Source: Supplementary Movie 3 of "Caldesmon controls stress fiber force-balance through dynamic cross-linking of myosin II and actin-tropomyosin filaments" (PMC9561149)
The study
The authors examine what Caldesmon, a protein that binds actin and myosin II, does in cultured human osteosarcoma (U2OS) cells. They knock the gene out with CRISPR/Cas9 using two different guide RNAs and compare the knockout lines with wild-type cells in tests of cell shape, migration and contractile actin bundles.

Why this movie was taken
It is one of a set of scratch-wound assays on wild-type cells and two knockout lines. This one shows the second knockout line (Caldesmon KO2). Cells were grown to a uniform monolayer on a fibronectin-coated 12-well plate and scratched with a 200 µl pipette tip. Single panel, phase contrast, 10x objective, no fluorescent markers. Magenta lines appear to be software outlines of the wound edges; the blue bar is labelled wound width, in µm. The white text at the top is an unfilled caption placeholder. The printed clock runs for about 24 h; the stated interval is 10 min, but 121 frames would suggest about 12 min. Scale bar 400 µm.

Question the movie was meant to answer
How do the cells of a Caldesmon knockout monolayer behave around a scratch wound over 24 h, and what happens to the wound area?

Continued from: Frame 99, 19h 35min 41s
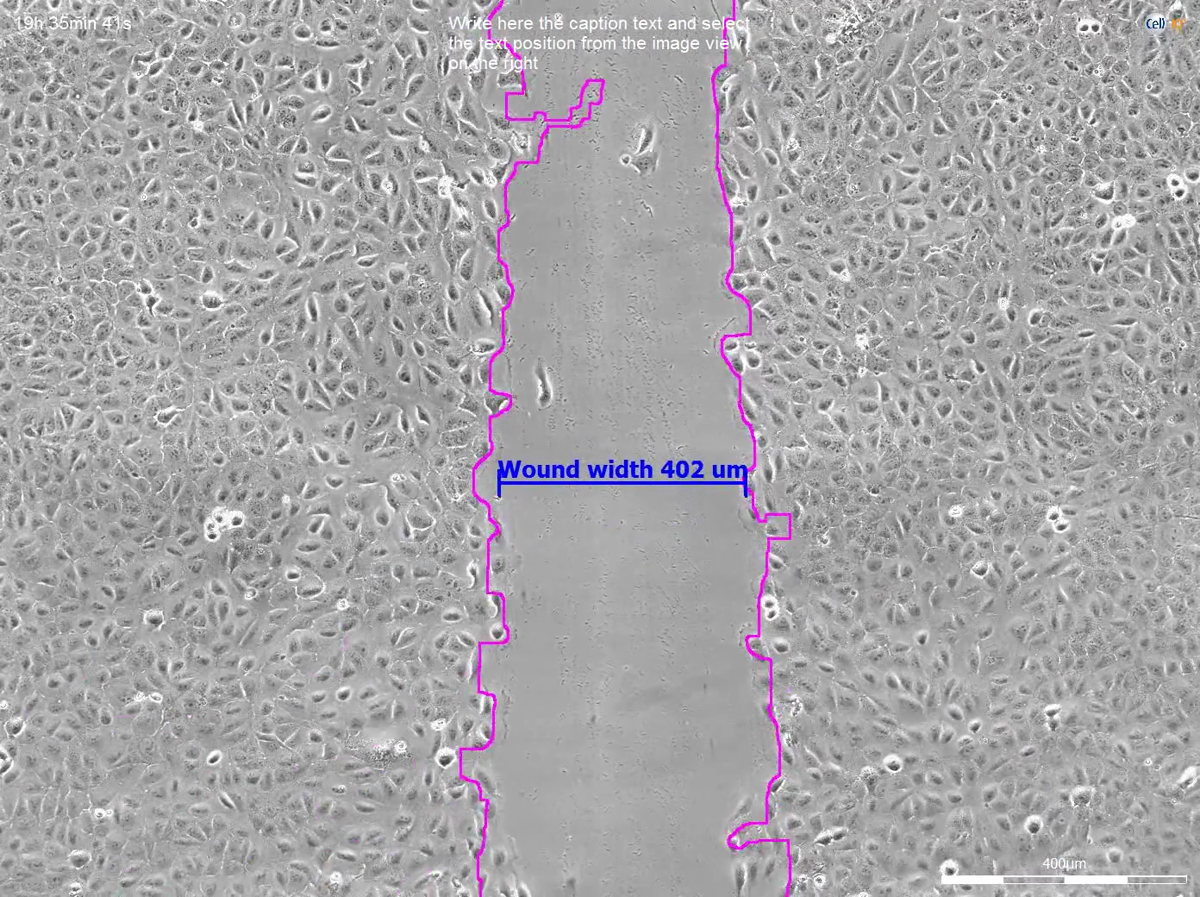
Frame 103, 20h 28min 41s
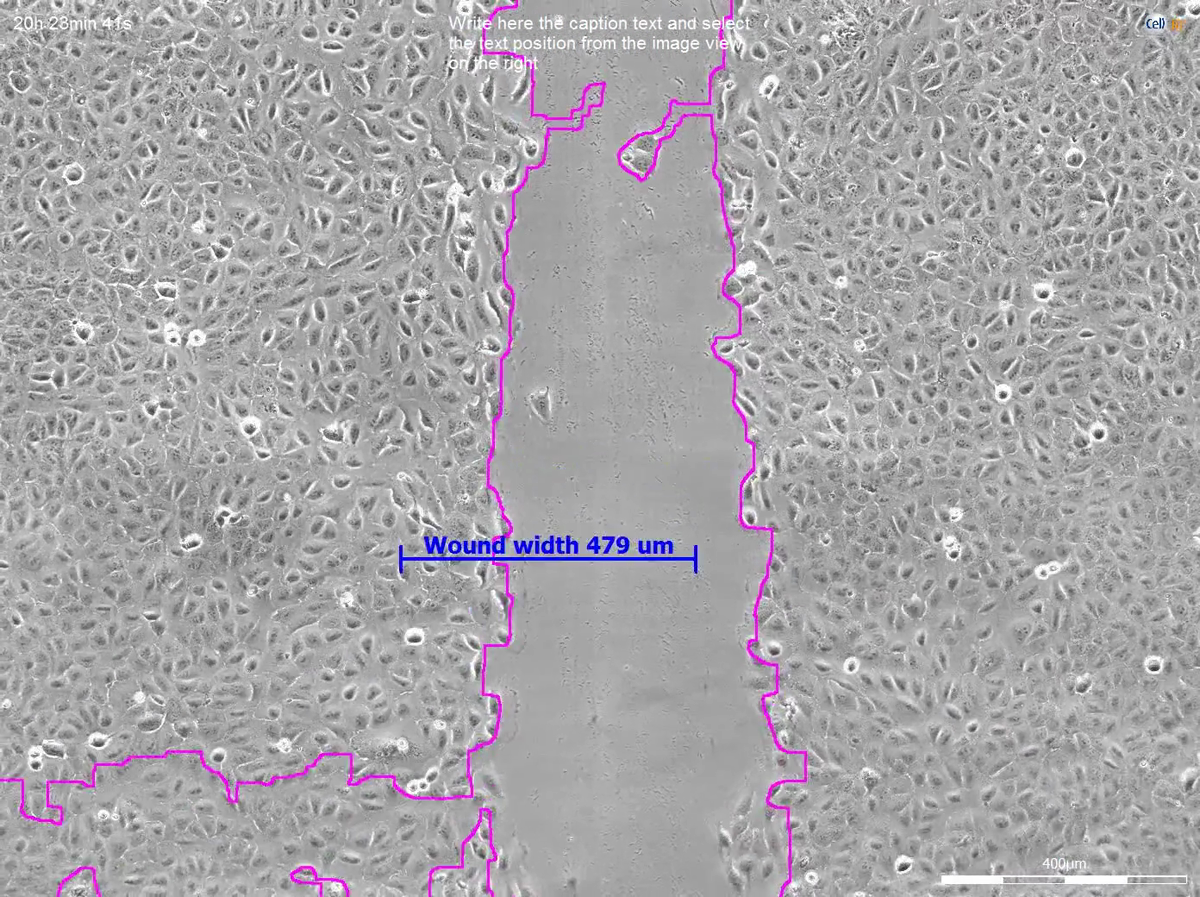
The knockout fronts are still inching inward. The width reading eases from 402 to about 395 µm over roughly 36 minutes, about 6 µm/h per side but too small a change to show slowing. The final 479 µm comes from the outline cutting into intact monolayer. A shallow bay on the front that released the escaped cell fills by roughly 20 µm, so local catching-up continues.

The escaped cell draws into a spindle with a long thin tail, then pulls the tail in and becomes compact, its body moving 20–30 µm along the margin rather than across the gap. Rear release, probably through adhesion turnover and myosin II contraction, therefore works without Caldesmon, while its heading is no longer tied to the open space.

Deeper behind that front, two cells round up, become doublets and then flatten apart, nearly in step and within about 40 minutes, showing rapid furrowing and respreading again. The presumed daughters in the gap spread together into a broader patch without travelling.

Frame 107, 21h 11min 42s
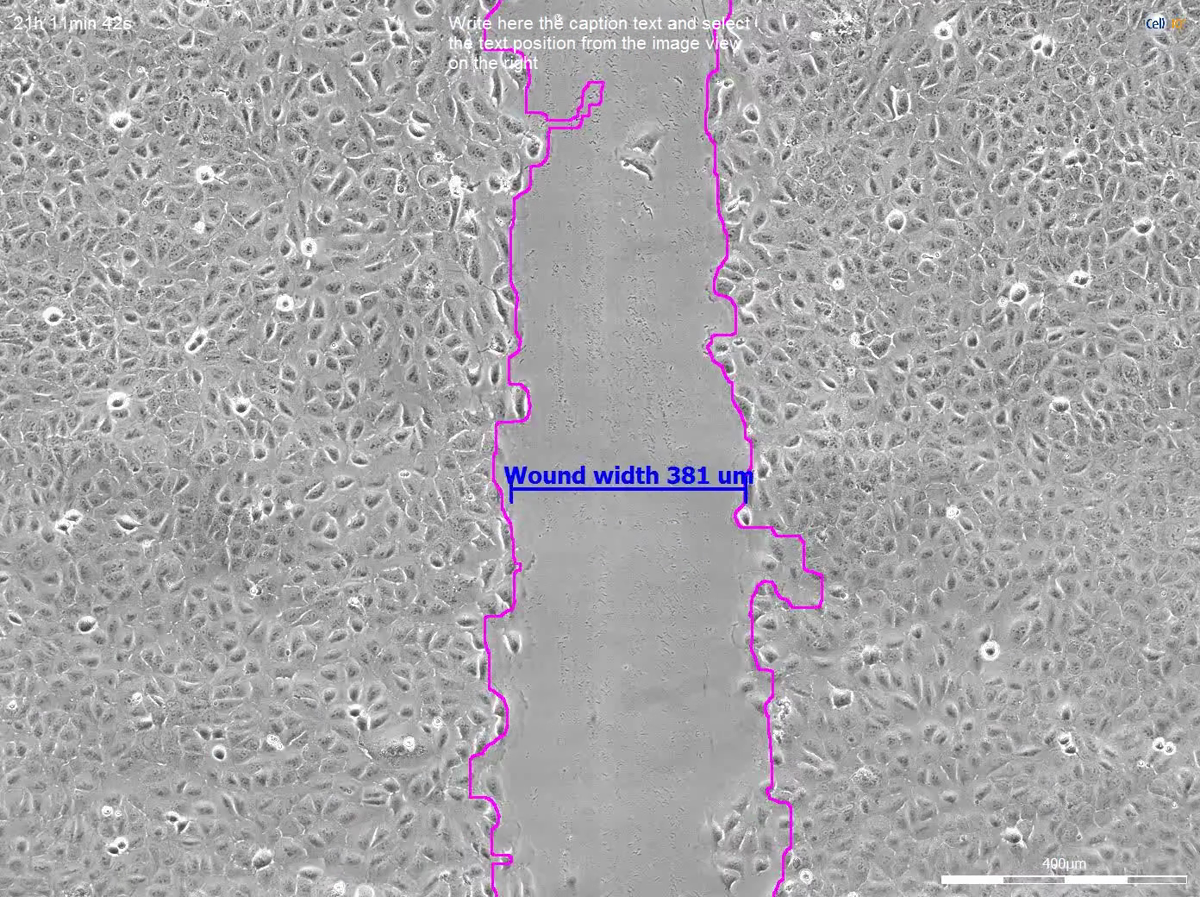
The knockout fronts are still inching inward: clean width readings fall from 395 to 381 µm over roughly an hour, about 7 µm/h per side, too small a change to establish slowing. The 483 and 466 µm readings between come from the outline cutting into intact monolayer.

The escaped cell reverses. It stretches into a spindle, then compacts as its body moves about 30 µm back toward its front, which advances slightly to meet it, and ends against the margin. Its polarity has thus turned away from the open space, and its excursion, like the earlier lone crawler's, proves temporary. It probably keeps its traction machinery but lacks a persistent front–rear axis; whether Caldesmon loss causes this needs the wild-type comparison.

The presumed daughters resolve again into two distinct cells without travelling. Just behind the opposite front, a rounded cell becomes a doublet within about 12 minutes and flattens within the next half hour, another rapid furrowing and respreading without Caldesmon.

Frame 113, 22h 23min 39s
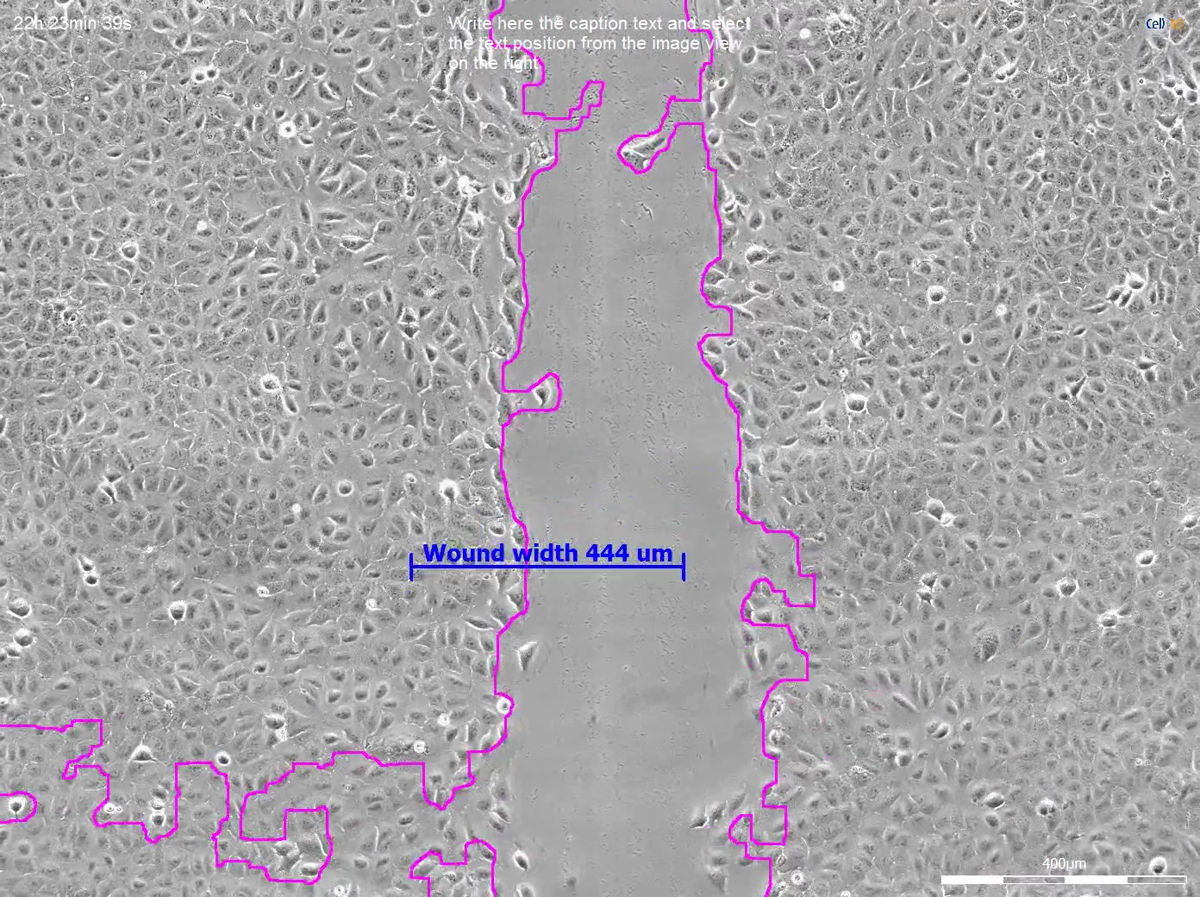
The knockout fronts are still closing at their recent pace: clean width readings fall from 381 to 364 µm in about 48 minutes, roughly 11 µm/h per side, supporting no lasting slowdown. The 476, 531 and final 444 µm readings come from cuts into intact monolayer. The visible margins gain up to about 10–20 µm over the interval.

The escaped cell, back against its margin at the start, sets out a second time. It bulges there with little progress for about 45 minutes, then spreads a broad front and pushes out about 45 µm, mostly in the second half, drawing out a thin tail toward neighbours that lag behind. Probably a stable lamellipodium forms late and traction then pulls the body forward. Its return was therefore a change of heading rather than a lasting reunion with the sheet: the cell can rebuild a front but not hold one direction for long. Farther along the same front, another cell already just off the margin drifts about 20 µm outward but at least as far along the edge, so outward polarity still varies from cell to cell.

Beyond it, a margin cell rounds up, probably entering mitosis; doublet formation is not yet clear. The presumed daughters draw together into one elongated patch without travelling.

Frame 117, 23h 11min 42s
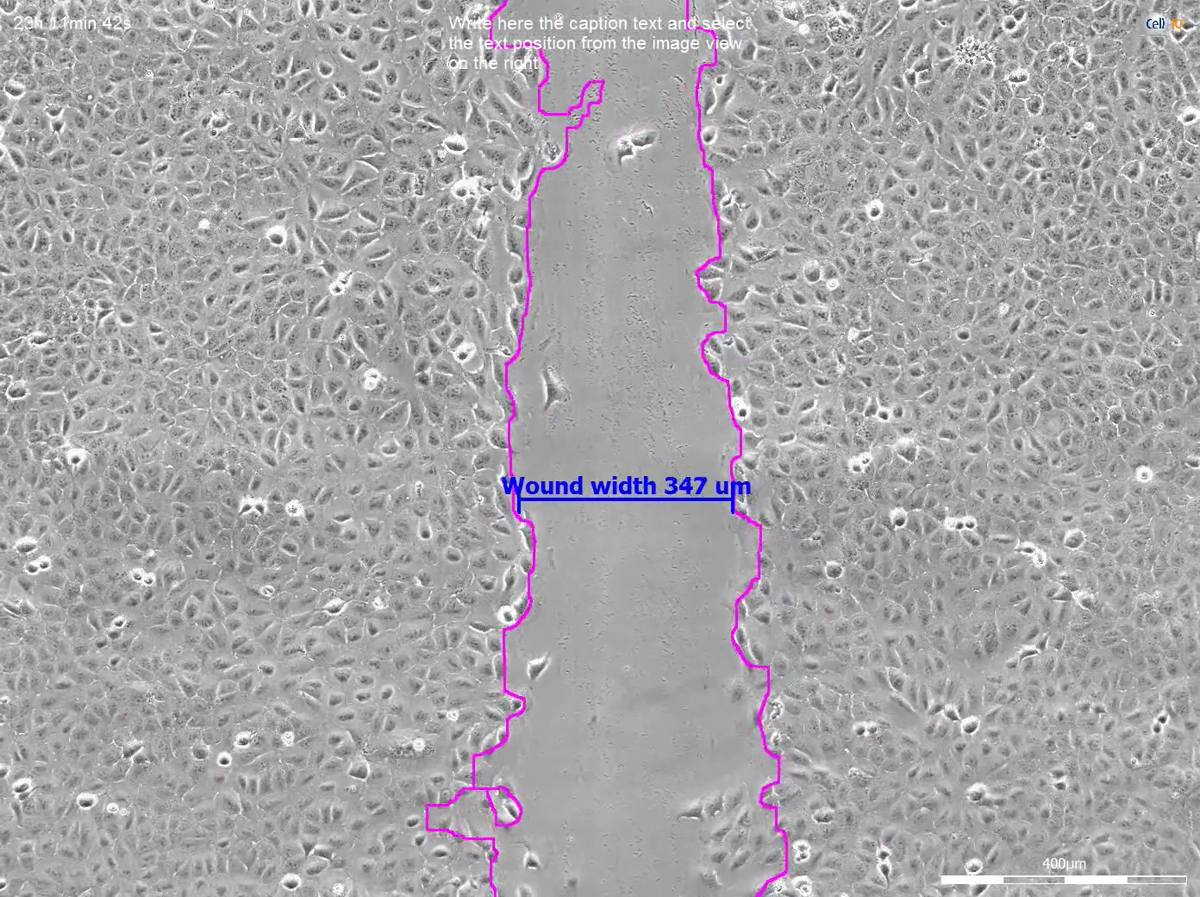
The knockout fronts are still closing at about the recent pace: cleaner width readings fall from 357 to 347 µm over the last 36 minutes, roughly 8 µm/h per side, too small a change to show a slowdown.

The twice-escaping cell now breaks free again, ending about 15 µm farther out with open substrate behind it. It first spreads a broad front, then narrows into a tapered shape lying more along the margin, much as it did on its first excursion, so its protrusion is probably not locked toward the gap. The other free cell likewise fans out, then narrows, moving about 20 µm outward and as far along the edge.

The rounded margin cell becomes a doublet within about 12 minutes and flattens by 24, confirming mitosis and again showing rapid furrowing and respreading without Caldesmon. Nearby, another border cell swells and rounds up, probably entering mitosis, which would pause its migration. The presumed daughters separate once more, still without travelling.

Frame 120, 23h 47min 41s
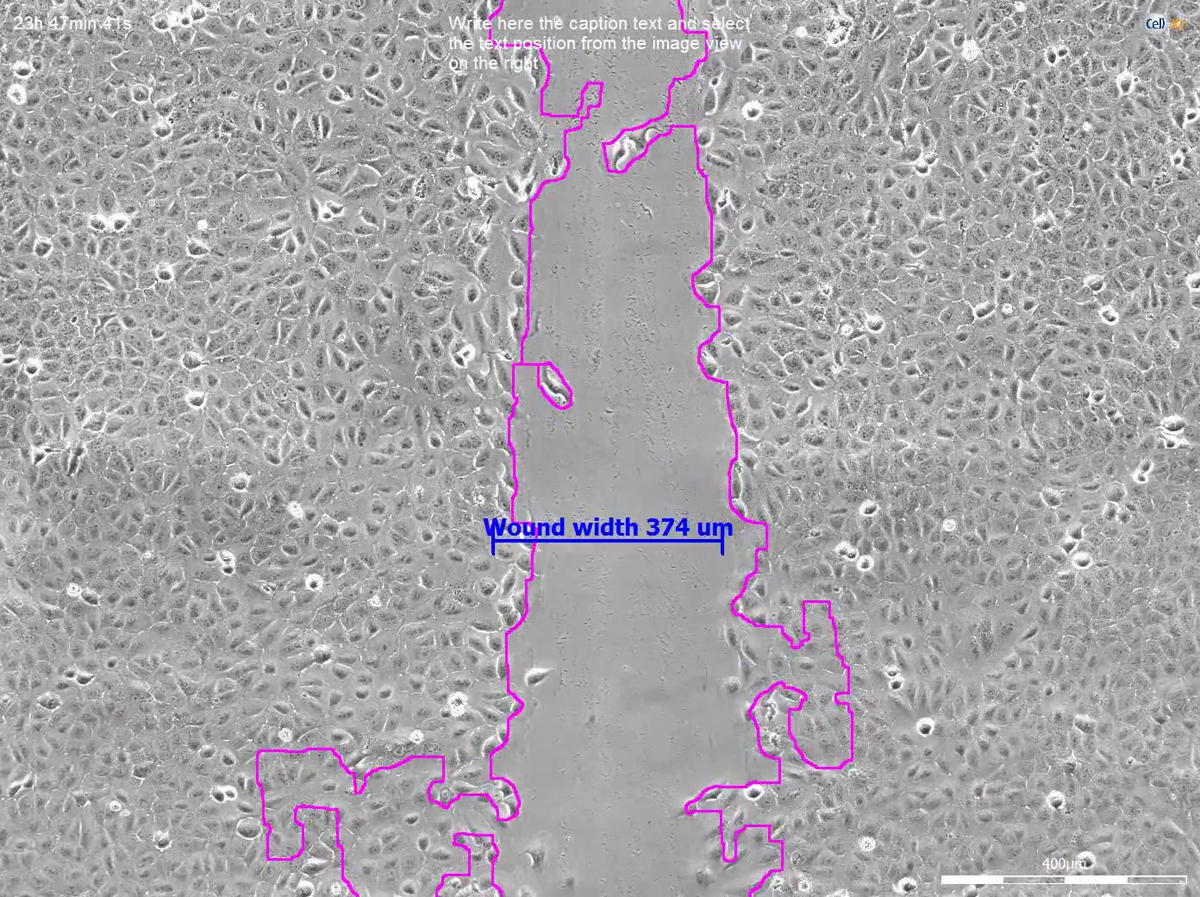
The knockout fronts are still closing the gap as recording ends, but it stays wide open. The width dips from 347 to 340 µm in 24 minutes, roughly 9 µm/h per side. The 368 and 374 µm readings mostly reflect cuts into intact monolayer. Over the whole run, 910 to about 340 µm gives about 12 µm/h per side and roughly 60% closure, both approximate. Caldesmon loss therefore permits sustained migration, but only the wild-type comparison can show whether it alters the speed.

The cell that broke free draws in its tapered margins and becomes a compact oval within about 24 minutes with little net travel, probably losing protrusion and adhesion, or entering mitosis. The other free cell slips about 15 µm along the edge, not outward, so separation still does not secure outward polarity.

The swollen border cell lengthens, shows two adjoining bodies within about 24 minutes, then loses its brightness and flattens as a pair, so it has probably divided. The presumed daughters draw together again, without travelling.

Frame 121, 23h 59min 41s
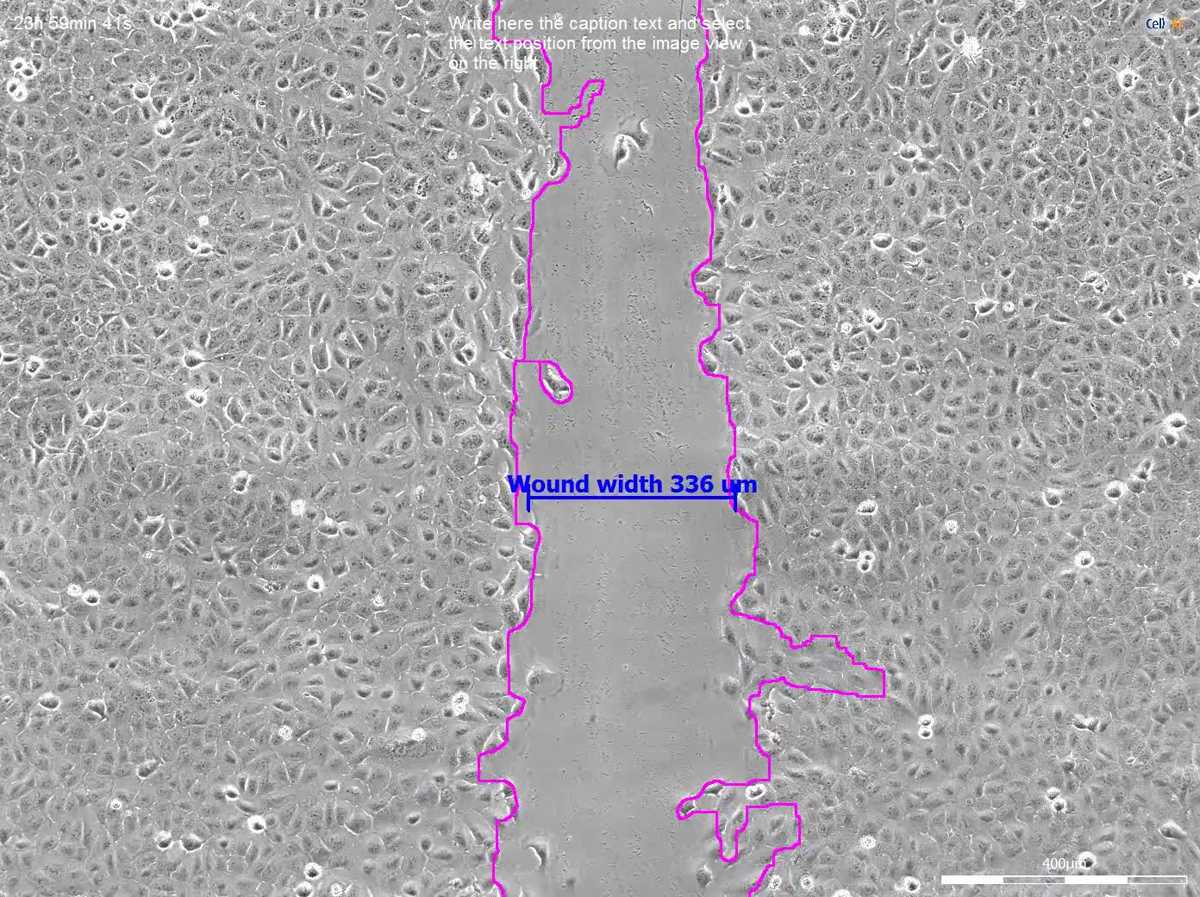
The knockout fronts barely move in these last 12 minutes, so the wound ends open. The fall from 374 to 336 µm is mostly the outline releasing occupied monolayer. Against the cleaner 340 µm before it, the change is within measurement error, and the final width leaves about 63% of the starting gap closed.

The single cells are more active than the margin. The free cell that slipped along the edge goes from narrow and tapered to broadly fanned, with a thin flat margin facing the gap, probably a new Arp2/3-driven lamellipodium gripping fibronectin. Its body hardly moves, so protrusion comes before any translocation. The compact oval cell stays put without forming a doublet, leaving mitosis there unconfirmed. The presumed daughters open apart again, still in place.

Deep behind the opposite front, a rounded cell becomes a doublet, so division continues to the end without Caldesmon. Whether closure is slower or faster than normal needs the wild-type movie.

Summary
Caldesmon-knockout U2OS cells close the scratch as a loosely connected crowd. Border cells probably advance by actin-driven protrusion, integrin grip on fibronectin and myosin II traction, while followers fill the spaces behind. The printed gap narrows from about 910 µm at 0 h to 641 µm near 7.5 h, 524 µm at 13 h 12 min and 336 µm at 24 h. The visible margins, which avoid most outline errors, close at about 14 µm/h per side in the first 3 h, 16–20 µm/h until about 8 h, then about 10 µm/h to the end. The front that shed lone cells supplies most of the early lead. Single cells leave the margins, and at least two return (by 13 h and 21 h), but one of these leaves again within about an hour or two. The presumed daughters in the gap reshape for hours with little travel. Cells round up, become doublets and respread throughout, including at both margins. These divisions replenish the monolayer without visibly driving its edge.

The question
Knockout cells stay adherent, migrate inward from both sides, divide, and close about 63–66% of the wound in 24 h without sealing it. The frames at 0 h, 7 h 47 min, 13 h 12 min and 24 h show this best. At 7 h 47 min and 20 h 29 min the outline cuts through intact monolayer, so those printed widths (724 and 479 µm) overstate the gap. This movie alone cannot show whether Caldesmon loss changes closure. In the companion movies, a wild-type wound of similar true width is nearly closed by about 24 h, while the first knockout line, like this one, still has a gap of roughly 300 µm. That agrees with slower closure without Caldesmon, but these are single wells; the effect needs replicates and control of proliferation.

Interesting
1. Closure first speeds up, then slows to a little over half its earlier pace after about 8 h. The leading front slows most, from a peak near 24 µm/h to about 10, but the other slows too. The wild-type and first-knockout wells slow by a similar proportion, so the slowing is probably general, perhaps a fading wound response or changing crowding, while absolute speed differs. I am fairly sure of the slowing but not its cause. Retracing the edges by hand in replicates, with fresh medium or blocked proliferation, would test this.

2. Cells off the margin crawl, turn along the edge, return or set out again, and the stranded pair barely travels. One cell leaves, returns to its margin and leaves again within about six hours, so protrusion is repeatedly rebuilt in new directions. Directional persistence may depend on neighbours. The behaviour is clear, but it involves few cells, and a Caldesmon link is a guess. Tracking sparse and border cells of wild-type, knockout and re-expressing lines would test it.

3. Rounded cells often become doublets within 12–24 minutes, whereas a few small, bright cells stay round for hours without splitting, one of them while a neighbour divides beside it. Caldesmon seems dispensable for division, and the persistent round cells are probably dead or poorly attached rather than delayed in mitosis. I am confident of the first and less sure of the second. Labelled histone, myosin II and a viability dye would separate delay from death.

